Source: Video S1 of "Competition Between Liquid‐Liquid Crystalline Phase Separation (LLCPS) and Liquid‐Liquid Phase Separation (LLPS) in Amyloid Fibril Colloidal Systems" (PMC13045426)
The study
The authors make rigid amyloid fibrils from purified food proteins (hen egg white lysozyme or β-lactoglobulin), vary pH and concentration, and study how the fibrils separate into dense and dilute phases. There are no cells; this is a protein solution in a glass-bottom well.

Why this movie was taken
It is a photobleaching (FRAP) experiment on a tactoid, a fibril-rich condensate formed by LLCPS, in lysozyme fibrils at pH 2.0 (2 wt %). Blue is Thioflavin T, a dye that fluoresces on amyloid fibrils. Spinning disk confocal, 100× objective; a 405 nm laser is used for imaging and, at full power, for bleaching. Single panel with a text legend at right. Red circle: area to be bleached, in a tactoid (analysis region 3 µm across); green square: control area in another tactoid; white triangle: background control. Frames after bleaching are labelled as 2 s apart; no running clock is printed. Scale bar 20 µm.

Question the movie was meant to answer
How does fluorescence in the bleached tactoid change over time, compared with the control areas, and what does this say about fibril mobility inside it?

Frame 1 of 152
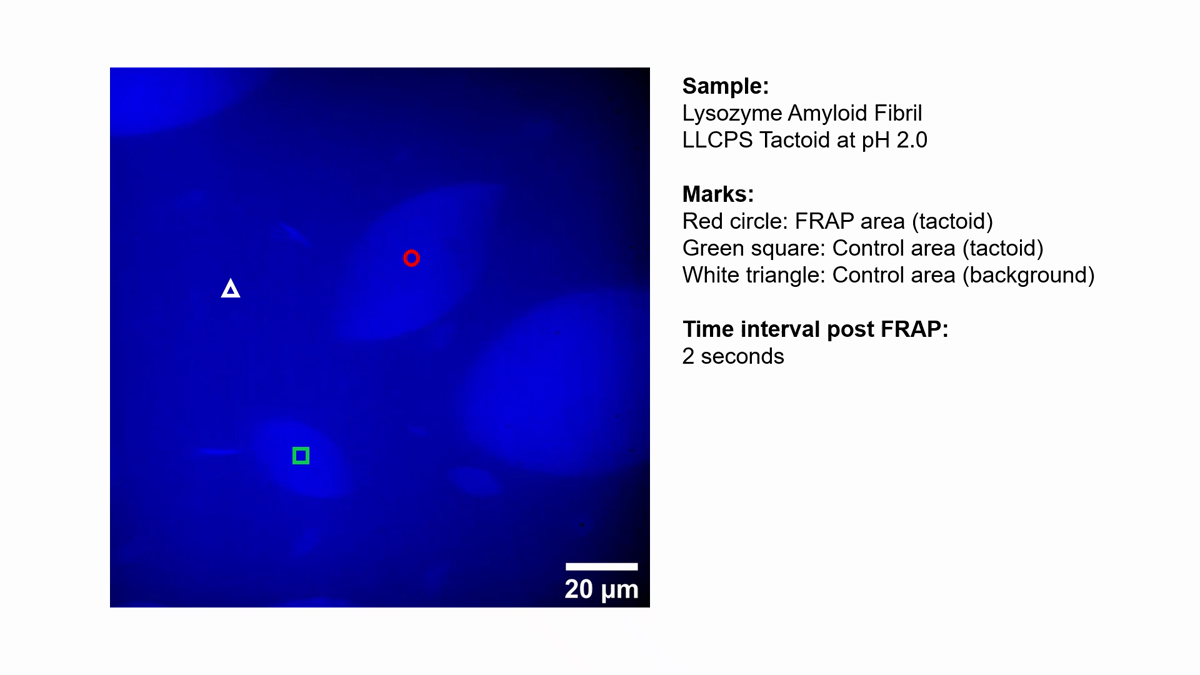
Lysozyme amyloid fibrils, stiff rods of stacked β-sheet, have separated here into two coexisting liquid phases: spindle-shaped tactoids rich in fibrils and a more dilute surrounding phase. At pH 2.0 lysozyme carries a strong positive charge, so the fibrils repel one another. In other rod suspensions, crowding above a threshold makes rods align because they gain translational freedom, and this probably drives condensation here. The pointed ends of the target tactoid, about 60 µm long, fit nematic order, in which surface tension competes with the elastic cost of bending the aligned fibrils; the frame does not show fibril orientation directly.

Thioflavin T fluoresces fairly evenly within each tactoid and only modestly less outside, so the surroundings probably still hold many fibrils, though out-of-focus light may add to that signal. Small slivers beside large, rounder domains suggest tactoids at different stages of growth or coalescence, neither of which is seen happening yet.

The target area is still as bright as the tactoid around it, so this appears to be the unbleached state. Bleaching will ask whether fluorescent fibrils move in from neighbouring regions. Because Thioflavin T binds reversibly, dye exchange could also restore signal without fibrils moving, whereas a lasting dark spot would argue that both are slow.

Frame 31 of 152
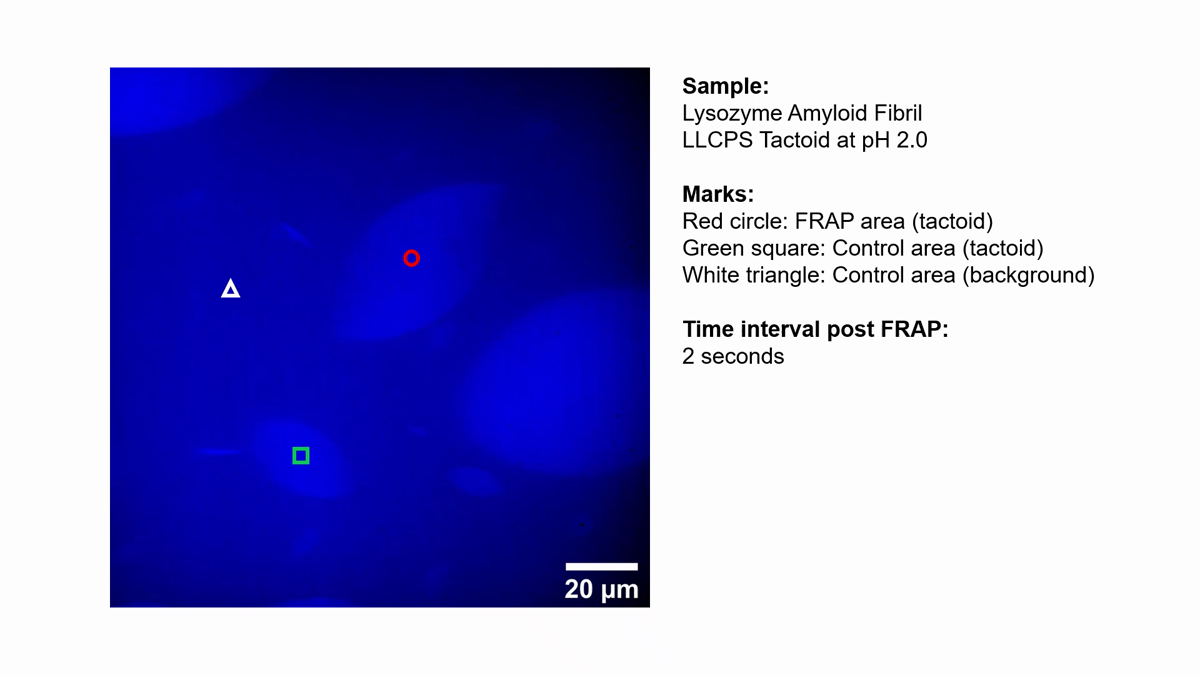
This interval gives no information about how the two fibril phases behave over time, because frames 1 and 31 are the same image held on screen. The pointed target tactoid, its rounder neighbours and the thin slivers are therefore one snapshot of coexisting dense and dilute phases. Their lack of growth, fusion or turning cannot be taken as evidence that the phases are at balance, or that the droplets are held by a viscous medium or by the glass.

The snapshot does give the state before bleaching. Thioflavin T fluorescence in the target area matches the tactoid around it, and the control tactoid is only slightly brighter. The dilute phase just outside the target or control tactoid is only about one fifth to one quarter dimmer than the tactoid itself. If out-of-focus light is not the main reason, the surroundings hold many dye-binding fibrils and could also act as a reservoir of dye for the tactoid.

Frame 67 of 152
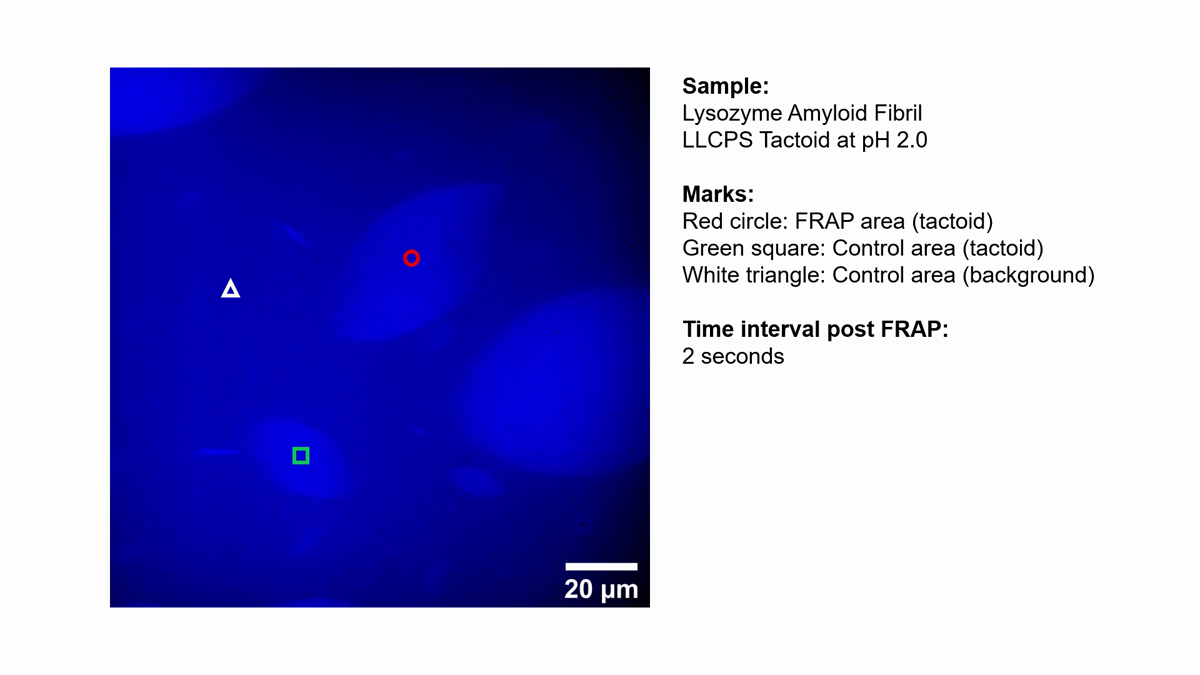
The fibril phases still show the same snapshot: frame 67 repeats the earlier image, apart from differences no larger than compression makes, so no bleach has happened and no measurable time has passed. The 2 s spacing applies to images after bleaching and cannot be used to time this held image.

The thin sliver beside the control tactoid, about 11 µm long and little more than 1 µm wide, is probably a small elongated tactoid lying side-on. Other amyloid tactoids are most elongated when small, with fibrils aligned uniformly along the long axis, and become rounder as they grow (PMC7591495); the sliver, the spindle and the rounder large domain fit that series. Whether the sliver can turn, drift or merge remains untested, as does movement of fibrils inside any tactoid. The target and control areas keep their starting Thioflavin T fluorescence and serve as the baseline for the bleach.

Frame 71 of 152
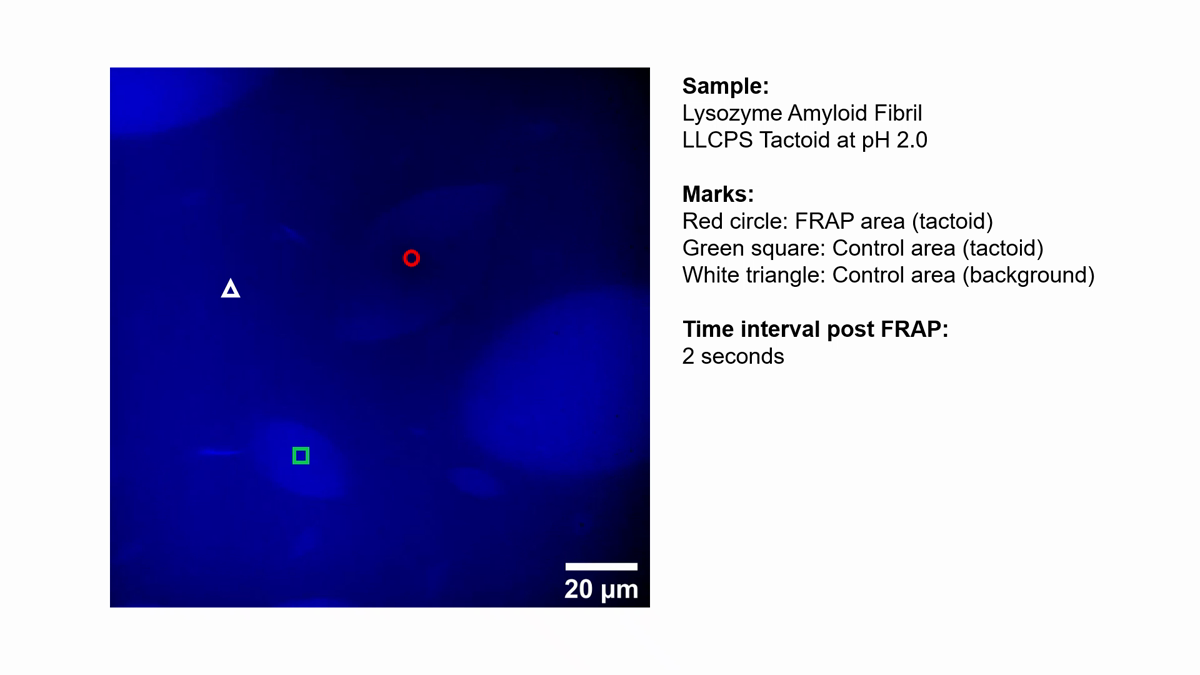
The bleaching pulse has now hit the target tactoid, removing about 70% of the Thioflavin T fluorescence at the target. The loss eases toward the two tips, which keep a little over half of their signal, and the spindle outline stays in place. The fibril phase has therefore kept its shape, so the loss is in the dye rather than from fibrils leaving or dissolving. The dye may be destroyed or only switched off: Thioflavin T bound to other amyloid fibrils can enter a long dark state that recovers slowly by itself and faster under 405 nm light (PMC11299178).

The dark zone spans tens of micrometres and ignores the tactoid boundary. The surrounding phase on the side facing the large neighbour falls to about 56%, and the near side of that neighbour to about 65%. Even the control tactoid, some 60 µm away, drops to about 81% in the same step, so it is not an untouched reference. Spread or scattered bleaching light probably explains this, though dye exchange during the pulse could have widened it. If fluorescence returns by sideways transport alone, it must come from far beyond the 3 µm analysis region.

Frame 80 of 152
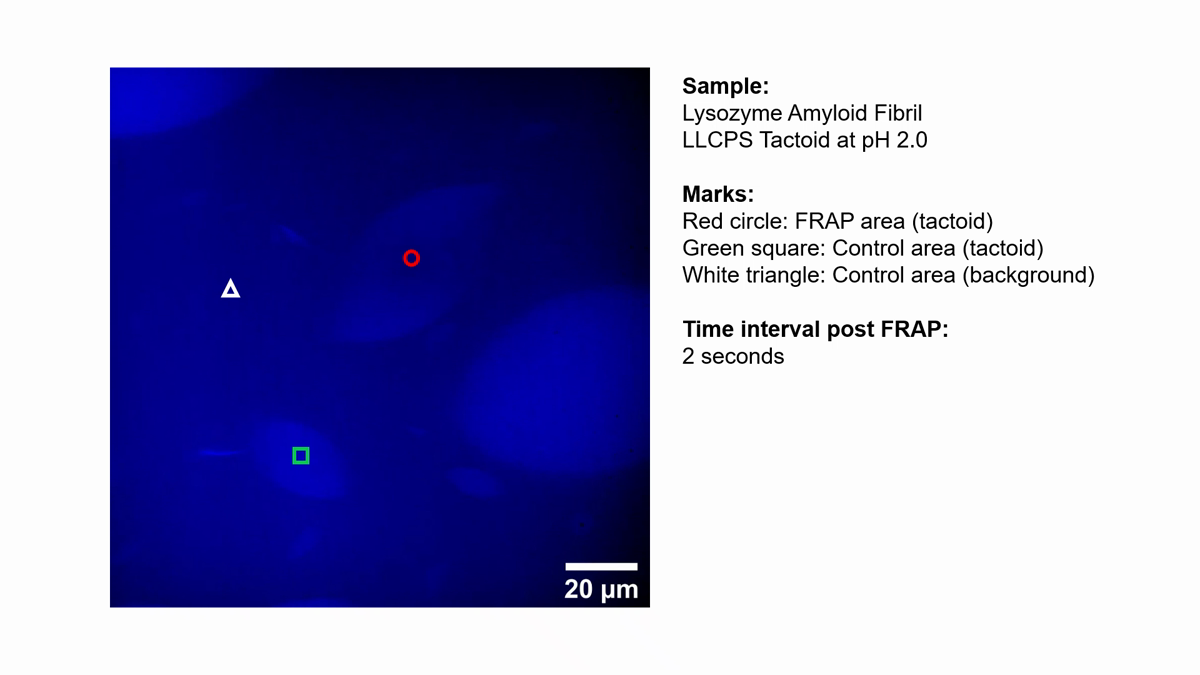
Thioflavin T fluorescence is returning to the bleached tactoid, and fast. Only two new images have appeared since frame 71, so about 4 s have passed, yet the target climbs from 30% to about 52% of its starting signal. The spindle is outlined all round again, with its middle still dimmer than its tips. The control tactoid stays level, so the illumination has not simply risen.

The return is not confined to the fibril-rich phase and does not creep in from an edge. The target, flanks, tips, nearby dilute phase and near side of the large neighbour all brighten together. If this were sideways transport over 10 to 15 µm, 4 s would require roughly 10 µm² per second, too fast to expect of long fibrils in a crowded nematic. More likely, unbleached Thioflavin T diffuses through the liquid, partly from above and below the focal plane, and exchanges onto the fibrils, or dye in a dark state switches back on under the 405 nm imaging light. Recovery at this stage says little about fibril motion.

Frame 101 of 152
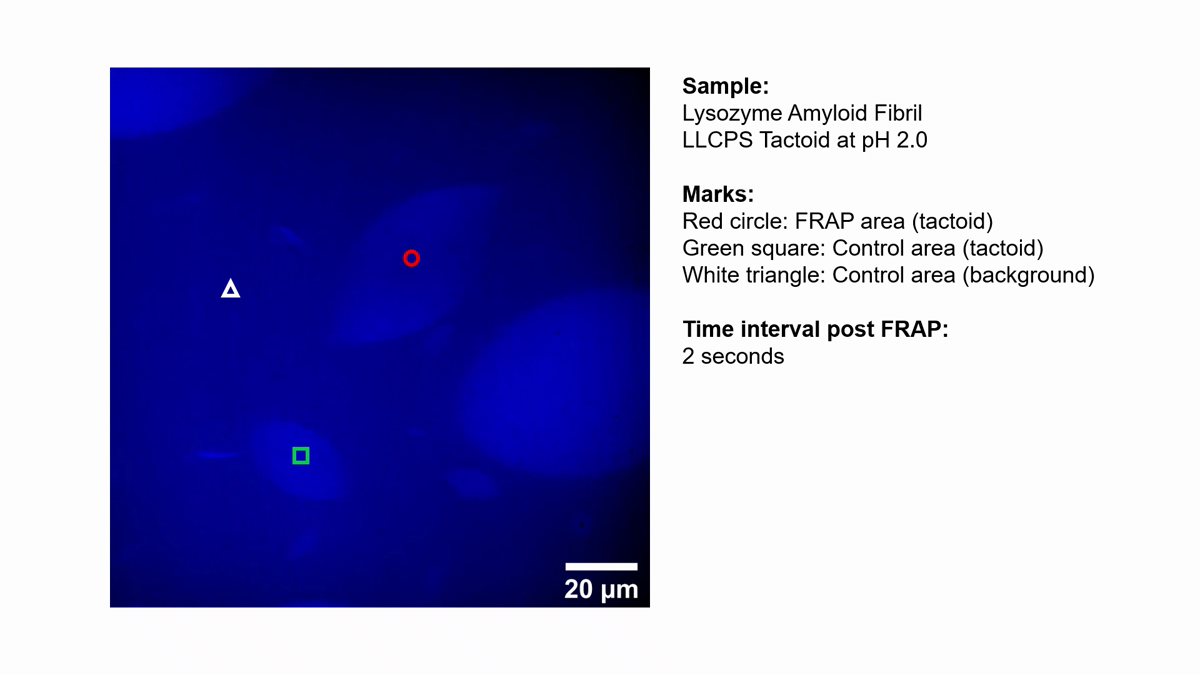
The bleached tactoid keeps regaining Thioflavin T fluorescence, more slowly now. About five new images have passed, so this is roughly 14 s after the bleach, and the target has reached about 70% of its starting signal. Its middle, which lost most, also regains most, so the spindle evens out: the target rises from about 78% to 92% of the mean brightness of the two tips. The rise is spread over the interval, each image adding less than the one before or about the same. The control tactoid is steady to within 2%.

The middle looks late mainly because it was bleached deepest. The dilute phase outside the spindle brightens alongside the tactoid, and areas along and across the long axis advance at much the same pace. Fibrils sliding along the axis should have favoured the axis and the dense phase, so they are an unlikely main source. Dye exchange throughout both phases, or dye leaving a dark state, fits better. The outline persists, although the slivers nearby drift by a few tenths of a micrometre to about half a micrometre.

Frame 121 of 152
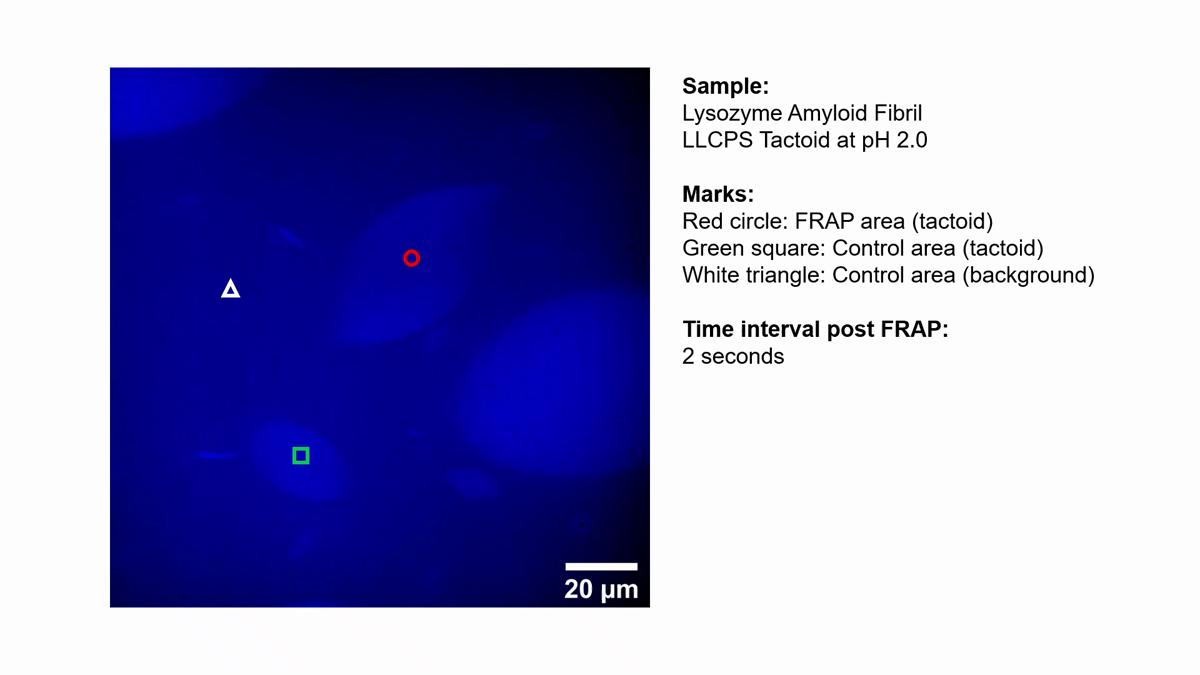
The bleached tactoid's recovery has nearly levelled off. Only about 8 s separate these frames, bringing the time since bleaching to about 22 s, and the target's Thioflavin T fluorescence rises from about 70% to 72% of its starting level. The control tactoid is level at about 83% of its own start, so relative to it the target has regained most of what it lost and stands near 87% of the original ratio. Its middle is still slightly dimmer than its tips.

Much of the apparent shortfall is shared with the whole field, which suggests dye lost, or left dark, over a wide area. A plateau below the starting level therefore does not by itself prove that fibrils are immobile. The local remainder could reflect tightly bound Thioflavin T, dye still in a dark state, or slow fibrils.

The spindle keeps its pointed shape, so the fluorescent signal was renewed without visible rearrangement of the condensate. Dye exchange among largely stationary fibrils would fit this, but so would fibrils moving within a stable nematic.

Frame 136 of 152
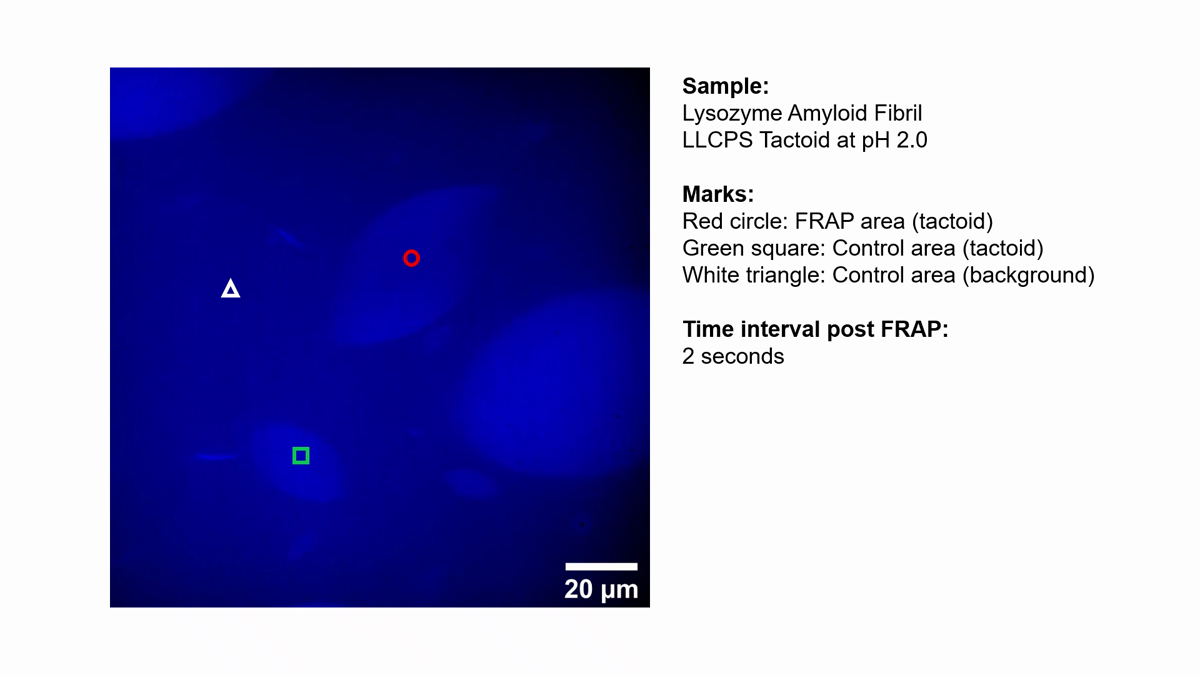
The bleached tactoid gains only a little more Thioflavin T fluorescence, from about 72% to 74% of its starting level over 8 s, and is now about 30 s past the bleach. The control tactoid stays level, so a slow tail of recovery is still running in the target. Its middle now has about 95% of the tips' brightness and the spindle is nearly even. Half of the visible recovery had returned in about 4 s at the target, and in similar time at the flanks, the tips and the nearby dilute phase. That shared pace is more like dye being renewed everywhere at once than fibrils refilling the tactoid from its edges.

The sliver beside the control tactoid has drifted about 1.7 µm since the bleach while keeping its orientation to within a few degrees. The target tactoid moved less, under 1 µm, so the whole field is not simply shifting with the stage, and the sliver is probably not stuck to the glass. A free rod 10 µm long in water should typically turn by some 30° in 30 s. A viscous, fibril-rich surrounding phase that carries the sliver slowly along would fit both facts.

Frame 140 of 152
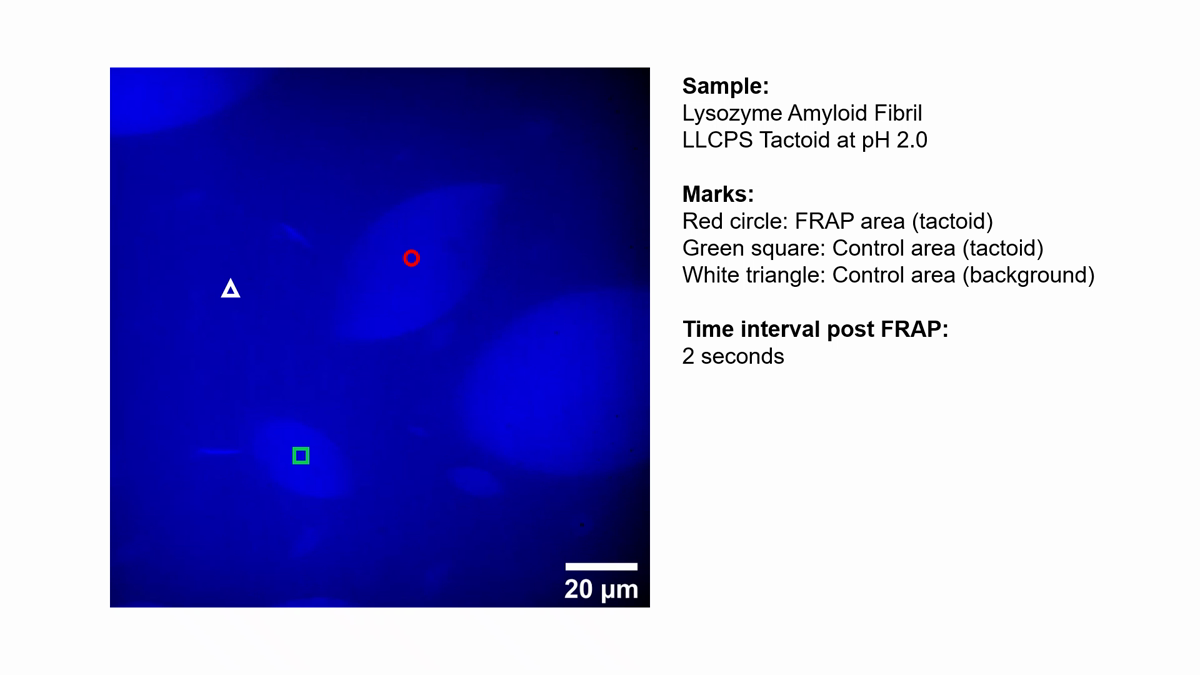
The tactoids are shown again as they were before the bleach: the recording has looped back to its opening image. Thioflavin T fluorescence in the target tactoid, the control tactoid and the dilute phase returns in one step to its starting values, and the slivers jump back to their original places, cancelling the slow drift that built up after the bleach. The domain at the field's edge is also in the first frame. No fibril process could restore brightness and position everywhere at once.

The real experiment therefore ends just before this frame, at about 30 s after the bleach, with the target at about 74% of its starting signal and the control tactoid at about 83%. The jump to full brightness must not be read as completed recovery. It does offer a direct comparison of start and finish: the target tactoid kept its spindle shape throughout, while the whole field ended dimmer, so the pulse took fluorescence from far more than the target.

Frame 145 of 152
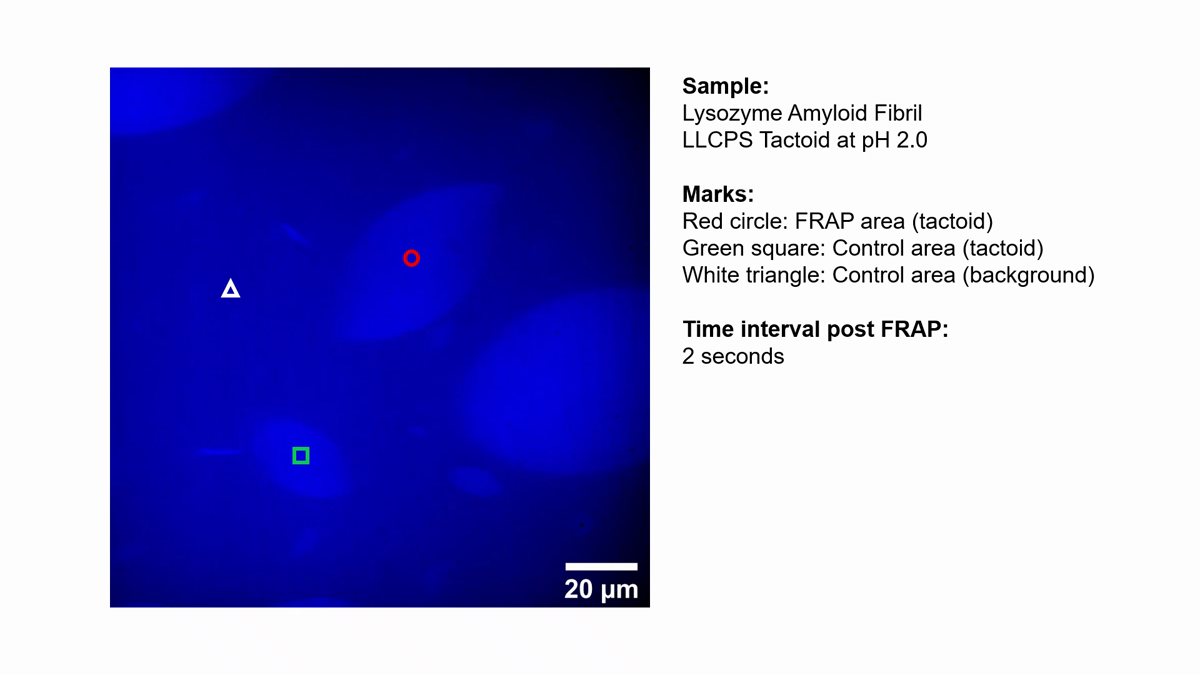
The fibril phases show nothing new here, because frames 140 to 145 hold the replayed pre-bleach image. The even Thioflavin T fluorescence of the target tactoid is its starting state rather than late recovery, and the absence of a dark core says nothing about slow dye exchange or fibril movement. The fixed position of the tactoids and slivers is likewise that of a held picture, whereas the slivers drifted visibly during the real recovery.

